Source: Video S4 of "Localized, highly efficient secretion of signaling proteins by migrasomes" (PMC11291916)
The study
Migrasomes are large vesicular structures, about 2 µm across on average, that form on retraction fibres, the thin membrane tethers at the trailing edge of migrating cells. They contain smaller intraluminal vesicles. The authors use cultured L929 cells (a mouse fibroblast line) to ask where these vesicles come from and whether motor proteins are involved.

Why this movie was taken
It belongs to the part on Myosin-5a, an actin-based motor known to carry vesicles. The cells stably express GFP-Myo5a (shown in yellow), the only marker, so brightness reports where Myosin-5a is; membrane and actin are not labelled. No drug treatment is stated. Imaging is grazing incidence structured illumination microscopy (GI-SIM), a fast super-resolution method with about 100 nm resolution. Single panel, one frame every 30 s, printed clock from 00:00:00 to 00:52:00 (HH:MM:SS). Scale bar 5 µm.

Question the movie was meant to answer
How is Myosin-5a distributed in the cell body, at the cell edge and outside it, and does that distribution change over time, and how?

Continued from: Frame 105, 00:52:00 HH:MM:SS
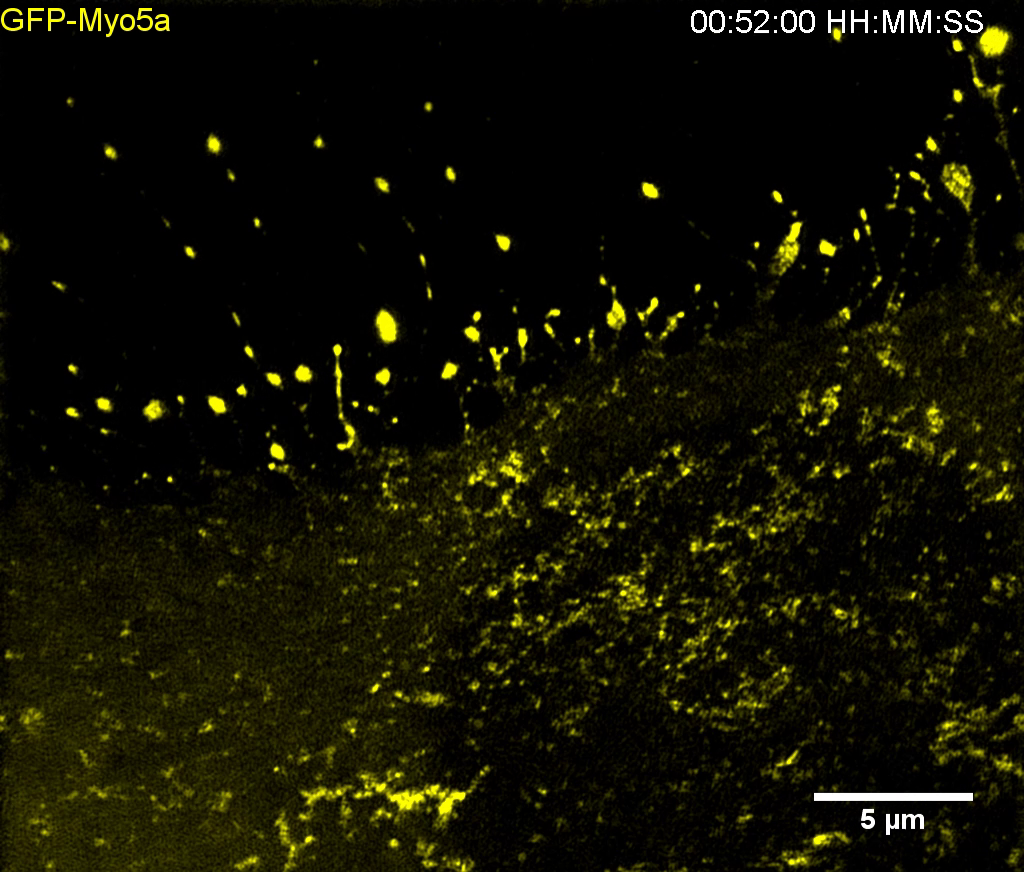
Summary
Myosin-5a, an actin-based motor, probably gathers with vesicles in the cell body and reaches the outside in two ways: it moves along retraction fibres from the margin, and it is left behind as the edge withdraws. At 0:00 Myosin-5a is already in the body, at the margin and in about 20 spots outside. For the first six minutes the margin moves little, yet motor lines fibres, clusters and slides both ways, while the dim central area, probably the nucleus, starts shifting away from the left margin (about 4 µm by 11:30). The left edge then withdraws about 2 µm, mostly between 6:30 and 10:00, exposing short fibres that become lined (12:30-13:00) and carry motor outward about 4 µm in one minute (14:00-15:00). Between 17:00 and 22:00 one curved fibre fills from its root, then its motor condenses at a bend and stays there. Retraction spreads from the left along the edge, mainly from 16:30, and reaches the far corner after about 22:00, in the end totalling about 1.5-5 µm depending on place, while distal foci shift by only about 0.5 µm, together, probably drift. Stalked foci multiply to roughly 100, and the share of signal outside the cell rises from about 5% to 20%. Body clusters re-form throughout, so they are a changing pool.

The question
Myosin-5a forms puncta, small rings and shifting clusters in the body, gathers at the margin beside fibre roots, and outside lines fibres or forms foci (0:00, 8:00). The distribution changes. Lined shafts and sparse foci give way to a dense belt of foci along the receding edge, with stable foci farther out (30:30, 52:00). Outward delivery is clearest at 14:00-15:00, 17:00-20:30 and 51:30-52:00, but inward movement is common.

The movie answers clearly where Myosin-5a is and that this changes. It answers only partly how: without membrane or actin labels, migrasomes, vesicles and motor clusters cannot be told apart, and one untreated cell cannot show that the motor drives transport. In a companion movie of the same study, some Myosin-5a foci lie in tetraspanin-4-ringed migrasomes and others on the fibres between them, so the foci here are probably a mixture.

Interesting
1. Cargo reverses on fibres whose distal foci stay put, even in opposite directions on neighbours. This may reflect mixed actin polarity, actin flow or membrane tension. Even the fastest outward runs (about 65 nm/s) are well below Myosin-5a cargo on bare actin in vitro, about 420 nm/s (PMC5461480), although 30 s sampling could hide faster steps. Reversal is well supported, its cause is not. Actin imaging, polarity by electron microscopy and motor-dead Myosin-5a would separate these.

2. Some foci hold position for the whole 52 min, and the one at the bend from 22:00 onward, although others disperse. Adhesions or membrane swellings may trap cargo. I am confident of the persistence, less so of trapping. Labelling integrin and tetraspanin-4 and photobleaching foci would show whether traps coincide with migrasome sites and exchange motor.

3. Near the far corner, retraction draws the wedge seen at 41:30 into a stalked head about 1 µm wide, granular throughout. It could be a swelling holding Myosin-5a vesicles, or motor lining its membrane. This is a guess from one marker. Membrane and vesicle labels, with correlative electron microscopy, would decide.

